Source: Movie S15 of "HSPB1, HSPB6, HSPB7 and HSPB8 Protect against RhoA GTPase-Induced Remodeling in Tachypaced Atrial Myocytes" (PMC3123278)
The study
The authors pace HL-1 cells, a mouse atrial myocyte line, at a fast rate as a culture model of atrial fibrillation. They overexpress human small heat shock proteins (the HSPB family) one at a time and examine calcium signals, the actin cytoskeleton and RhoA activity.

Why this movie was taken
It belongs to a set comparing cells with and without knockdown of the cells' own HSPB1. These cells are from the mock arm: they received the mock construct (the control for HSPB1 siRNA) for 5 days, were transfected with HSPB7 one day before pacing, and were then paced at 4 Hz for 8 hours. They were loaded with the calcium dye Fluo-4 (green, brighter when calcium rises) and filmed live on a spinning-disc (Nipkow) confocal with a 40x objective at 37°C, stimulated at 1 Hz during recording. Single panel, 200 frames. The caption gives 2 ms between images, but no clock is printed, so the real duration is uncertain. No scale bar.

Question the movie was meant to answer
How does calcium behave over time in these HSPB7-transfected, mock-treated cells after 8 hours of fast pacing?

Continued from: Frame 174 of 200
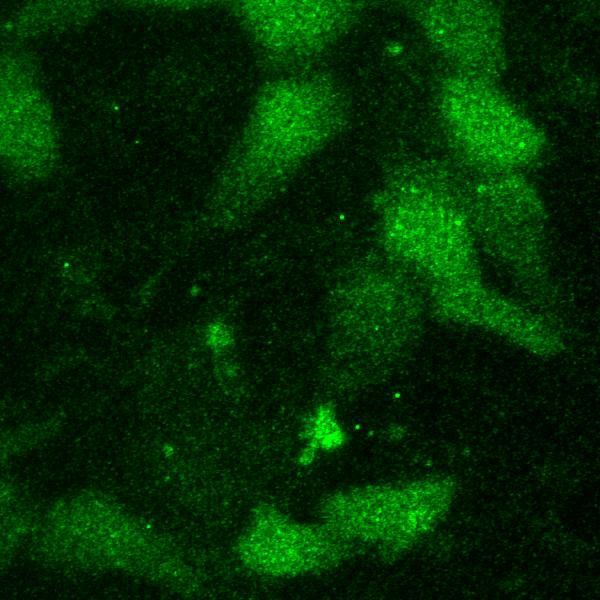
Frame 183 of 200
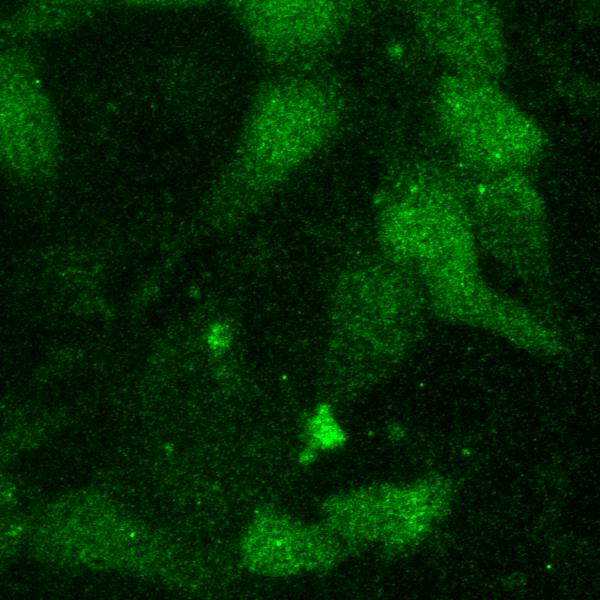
The myocytes complete the slow tail of the sixth transient and settle into diastole, with no extra release. Fluo-4 declines only modestly, mainly in the large central cell, the cell at its upper right and the spindle-shaped cell. The dim cell below and the right-hand neighbour, which cleared early, barely change. SERCA and the sodium-calcium exchanger are probably working slowly now because little free calcium remains for them. Small rises around frames 177 and 181 involve many cells at once and reverse, so they are probably imaging flicker.

In the large central cell, the rounded area loses its excess brightness and blends with the cytosol leading into the arm, as expected if the nucleus empties last. The specks at its upper end outlast this decline without starting a wave, again fitting dye in organelles. The paired cell's bright far end also persists, supporting a resting feature. With 30-frame spacing, the next release is due around frame 184; it has not clearly begun.

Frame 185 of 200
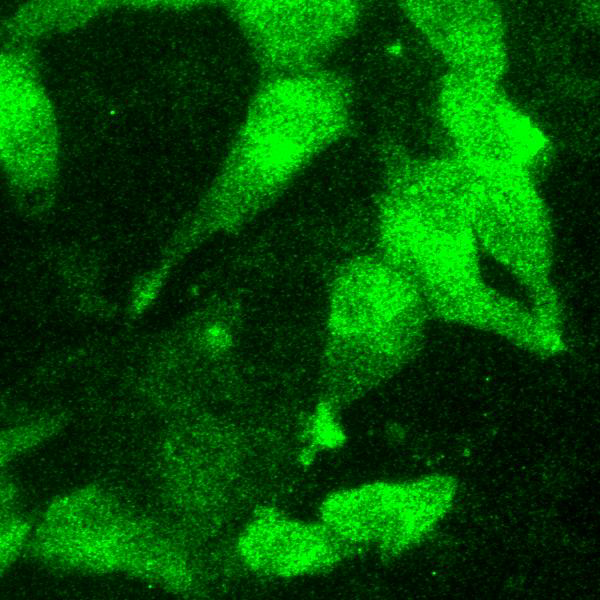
The myocytes fire a seventh transient, beginning in frame 184, so all seven upstrokes seen so far are 30 frames apart. The reticulum is therefore still refilling enough to release on every presumed 1 Hz stimulus. This fits preserved excitation-release coupling after fast pacing, but this movie alone cannot credit HSPB7 for it.

Fluo-4 rises in all responsive groups in frame 184 and climbs much further in frame 185, out to the tips of the spindle-shaped cell's process and the large central cell's arm. The compact body does not follow. In the large central cell, calcium rises broadly rather than spreading from the resting specks, which the brighter cytosol soon masks; this again argues that the specks are not release sites.

The compact bright zones return in frame 185, with another at the outer bulge of the upper-right cell. The right-hand neighbour's dim oval partly fills, consistent with a nucleus lagging behind cytosolic release, although thickness remains possible.

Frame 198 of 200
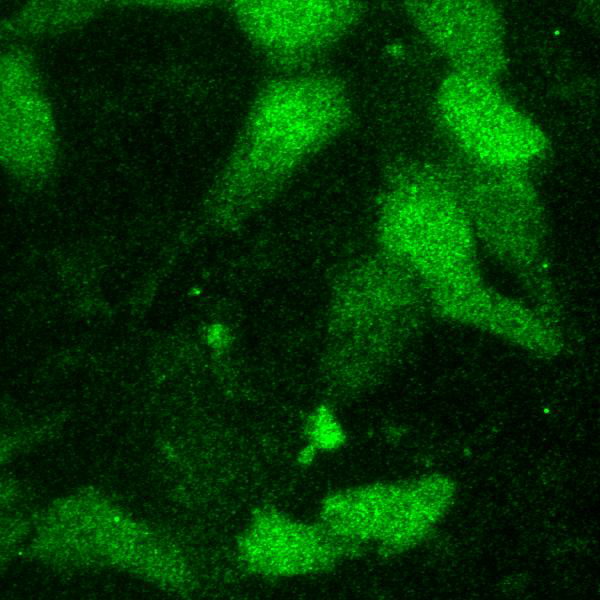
The myocytes take the seventh transient through its peak and most of its clearance, with no second release across the field. Most cells peak around frames 186 to 188 and then decline steadily; the abrupt dimming between frames 189 and 191 is largely imaging flicker. At frame 198, about half a second after onset if frames last 33 ms, clearance is still incomplete.

The dim cell peaks before the large central cell, and it and the right-hand neighbour have lost about half of their rise by frame 192, when the large central cell has lost only about a fifth. This repeated order supports stable differences between cells in release duration and clearance. In the large central cell, the bright zone beside the gap gives way by frame 194 to the adjoining rounded area, and a flat cell's disc rises and fades, both consistent with lagging nuclei. One departure is local: the end of a cell at the edge of the field rises slightly higher and stays up two or three frames longer than on earlier beats, perhaps a prolonged local release or a small movement.

Across the film, seven evenly spaced transients show no dropped or extra beats, so excitation, release and refilling still work after fast pacing. Crediting HSPB7, or judging whether transient size is normal, needs the comparison arms.

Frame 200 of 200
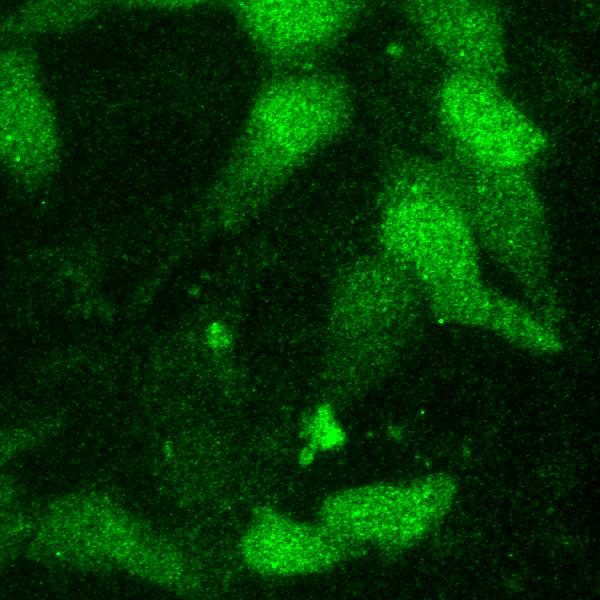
The myocytes are still in the decay of the seventh transient when the film ends, so its return to rest is not recorded. SERCA and the sodium-calcium exchanger are still lowering calcium, by a few per cent of each slow cell's signal per frame, but flicker masks this: the cells look dimmer in frame 199 and brighter again in frame 200, and the unresponsive compact body does the same, so this is not renewed release. The next release would be due around frame 214.

The order of clearance still holds: the dim cell and the right-hand neighbour are near rest, while the large central cell, the cell at its upper right and the paired cells keep more calcium. The isolated bright points move or vanish between frames and also occur outside cells, so they give no evidence of sparks. No wave appears to the end.

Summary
HL-1 myocytes convert each presumed 1 Hz stimulus into a calcium transient. In these cells depolarisation is known to open L-type channels, and the entering calcium triggers ryanodine receptors to release more from the reticulum. SERCA and the sodium-calcium exchanger then clear it. Fluo-4 reports only the resulting calcium rise and fall.

Seven transients began at frames 4, 34, 64, 94, 124, 154 and 184, always 30 frames apart. If each follows one stimulus, a frame lasts about 33 ms and the film about 6.7 s, not the 0.4 s implied by the caption. Responsive groups began to rise in the same frame, peaked 2 to 4 frames later (about 0.1 s), and lost half of their rise 8 to 15 frames after onset. Fast cells were within a tenth of rest by about 17 frames, slow ones only after 21 to 24. The last decay was cut off at frame 200. Most cells reached about 1.8 to 2.6 times their resting signal. Cells kept a similar order of decay from beat to beat. Flat cells were dim, but the clearer one rose about 2.3-fold, like its bright neighbours. The compact body, probably debris or a dead cell, did not respond. A flicker of about 5% every four frames rides on the signal and is not biology. No wave, extra beat or clear spark appeared; the end of one cell at the field's edge stayed up slightly longer on the last beat.

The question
After 8 hours of fast pacing, these cells still release and clear calcium regularly, with seven evenly spaced transients and no dropped beats. The upstrokes at frames 4–5, 34–35, 64, 94–95, 124, 154–155 and 184–185 show this, as do the declines by frames 25, 63, 89, 123, 149 and 183. Rises vary by only 1–5% between beats, also in cells whose peaks are hardly clipped, so alternation is absent. Clipping in the brightest zones (up to about half of their pixels) makes absolute amplitude a lower limit.

The movie alone cannot show that HSPB7 preserved the transients: no marker identifies transfected cells, and no control appears in it. Other movies of the study give a rough scale. Median peak over rest is about 2.2 here, 2.4 after normal pacing (S1), 1.3 after fast pacing without HSPB7 (S2), 1.6 with HSPB7 without the mock treatment (S9), and 1.75 with HSPB7 plus HSPB1 siRNA (S16). The fast-paced control also decays more slowly (half in about 13 frames after its peak, against 7 to 9 in the others). Transients here thus look closer to normal than to the fast-paced control, which agrees with loss of transients after tachypacing of HL-1 cells in other work (PMC6428932). With one uncalibrated field per condition, this is suggestive only, and it cannot settle whether HSPB1 is needed.

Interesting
1. Touching cells start together but decay in a repeated order: the dim cell below the large central cell and the right-hand neighbour fade first (frames 100–110, 132, 158). Some slow-clearing cells also rise more slowly. This could reflect stable differences in release duration, SERCA or HSPB7 level; HL-1 cells are functionally mixed even without pacing (PMC3938655). I am sure of the order, unsure of the cause. Tagged HSPB7, voltage imaging and SERCA staining of the same cells would test it.

2. Rounded areas fill late and stay bright late, while compact zones beside them brighten early (frames 49, 95, 155). In the spindle-shaped cell the rounded area peaks about 2 frames later and takes 16 rather than 9 frames after onset to lose half of its rise. The zones are dimmer than the rounded areas at rest, so thickness does not explain the sequence. Nuclei lagging behind reticulum-rich cytosol would, as known in rat ventricular myocytes (PMC6373492), and slow nuclear calcium could affect transcription. I am fairly sure; a nuclear dye and a nucleus-targeted indicator would test it.

3. Flat cells look unresponsive but are not: the clearer one doubles its own signal and recovers early, with a nucleus-sized disc outlasting its surroundings. They are probably thin or lightly loaded rather than impaired by pacing. A ratiometric dye and myocyte marker staining would test it.

